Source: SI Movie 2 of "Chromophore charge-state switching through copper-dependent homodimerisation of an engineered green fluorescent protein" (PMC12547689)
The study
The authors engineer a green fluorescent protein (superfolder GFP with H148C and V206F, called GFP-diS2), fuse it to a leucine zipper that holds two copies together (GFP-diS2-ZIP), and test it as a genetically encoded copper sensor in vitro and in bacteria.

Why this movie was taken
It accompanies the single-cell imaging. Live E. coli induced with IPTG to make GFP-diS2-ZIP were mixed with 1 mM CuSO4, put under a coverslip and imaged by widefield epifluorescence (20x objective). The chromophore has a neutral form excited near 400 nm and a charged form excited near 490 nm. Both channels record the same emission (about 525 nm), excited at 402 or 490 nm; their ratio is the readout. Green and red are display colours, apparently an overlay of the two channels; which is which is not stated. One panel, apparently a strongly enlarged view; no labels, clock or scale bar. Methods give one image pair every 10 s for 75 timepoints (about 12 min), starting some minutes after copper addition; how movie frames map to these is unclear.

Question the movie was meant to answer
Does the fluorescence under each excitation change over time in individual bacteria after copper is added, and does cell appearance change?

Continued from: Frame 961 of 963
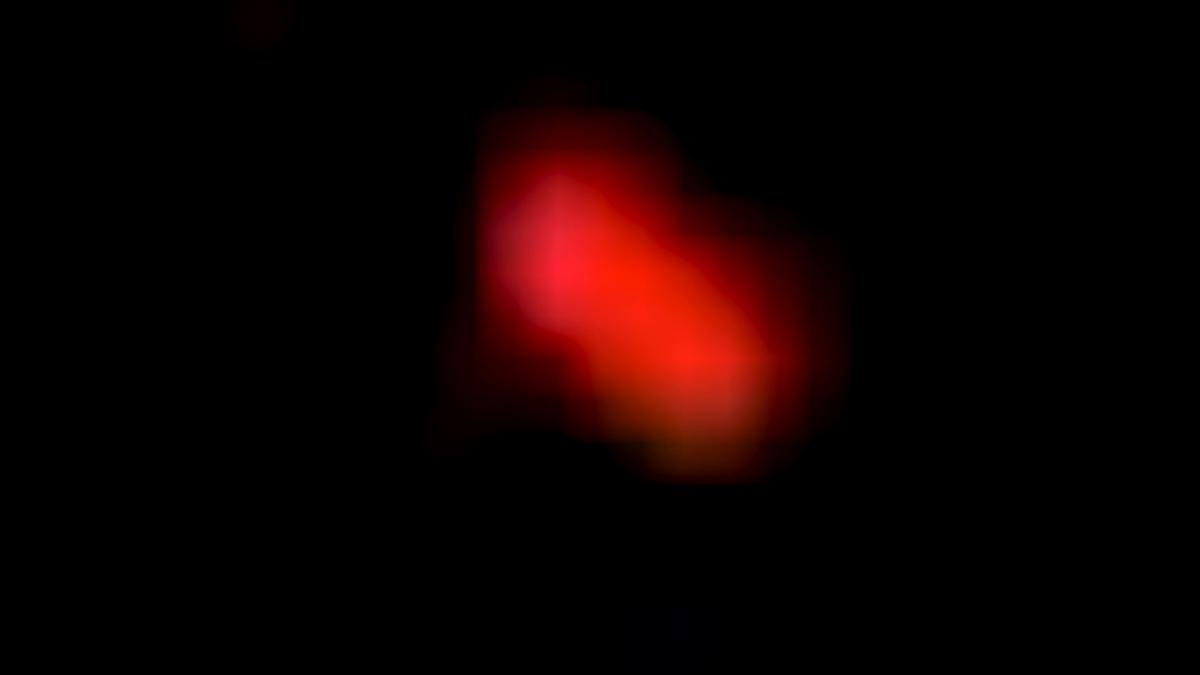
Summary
One *E. coli* cell, or an unresolved pair, carries GFP-diS2-ZIP, whose paired barrels probably make the neutral–charged chromophore balance sensitive to copper binding or thiol oxidation near residue 148. The movie plays one series of 75 images three times: 402 nm (frames 1–321), 490 nm (323–641), then both (643–963). Matching rocking of the body from image to image shows that the passages replay the same cell at the same times. At 10 s per image, both signals first rise together by about a third for 40 s, probably as the cell settles into focus. They then diverge. On the display scale, the neutral-form signal falls to about half its peak by 4.7 min and a fifth by 7.5 min, then loses about 15% per minute, to roughly an eighth by 12 min. The charged-form signal climbs to nearly twice its starting value by about 3.5 min and stays there. In the overlay, the blend is near-even at 2.3 min (frame 703), and charged signal clearly dominates by 6.5 min (811). The compact glow becomes a slanted, often notched body that drifts and rocks. Tilting, settling and Brownian motion can explain the rocking. A bacterium in the paper's other movie drifts the same way, so some of the slow drift may be stage or fluid movement.

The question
Partly. Yes, in this cell or pair, the 402 nm signal falls strongly (frames 21–319) and the 490 nm signal rises early (323–401), then shows no sustained loss (401–639). Their ratio, on the display scale, increases about tenfold. The overlay shows the change throughout the body (643–961). A second bacterium, in the paper's other movie, behaves alike: its 402 nm signal fades after a brief rise while its 490 nm signal, not saturated there, grows several-fold. Appearance changes from a rounded glow to a slanted, two-lobed body, probably through tilt and focus; I saw no separation or visible lysis. The movie does not show that copper causes the shift, because there is no untreated baseline or copper-free control, in either movie, and 402 nm light could contribute. Unknown display scaling prevents a true ratio, and two bodies cannot represent variation between bacteria.

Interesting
1. The neutral-form loss starts slowly, then its rate about doubles. Glutathione buffering and copper export may delay the response. Confidence is low to moderate: the 402 nm passage hardly saturates and the second bacterium also starts slowly, but a nonlinear display or early focusing could mimic a lag. Test raw intensity traces in *copA* or glutathione-deficient mutants, with copper-free controls.

2. The charged-form gain is over by about 4 min, while the neutral form goes on falling several-fold. The remaining neutral pool may be too small to add much, copper might also quench the charged form, or bleaching or partial saturation might hide the gain. The mismatch is moderately secure in this cell; its cause is not. The second bacterium keeps gaining charged signal for longer, so the timing may vary between cells. Record unsaturated spectra and fluorescence lifetimes, vary light dose, and add a chelator or reductant to test reversibility.

3. The body's apparent length in the neutral channel rises only about 10% over 12 min, an amount that levelling of a tilted rod could produce, so neither growth nor growth arrest can be claimed. In other work, 1 mM copper hardly slows wild-type *E. coli* in rich medium (PMC6747150). Confidence is low at this resolution. Image immobilised cells at high magnification with and without copper, add a membrane-integrity dye, then follow regrowth.

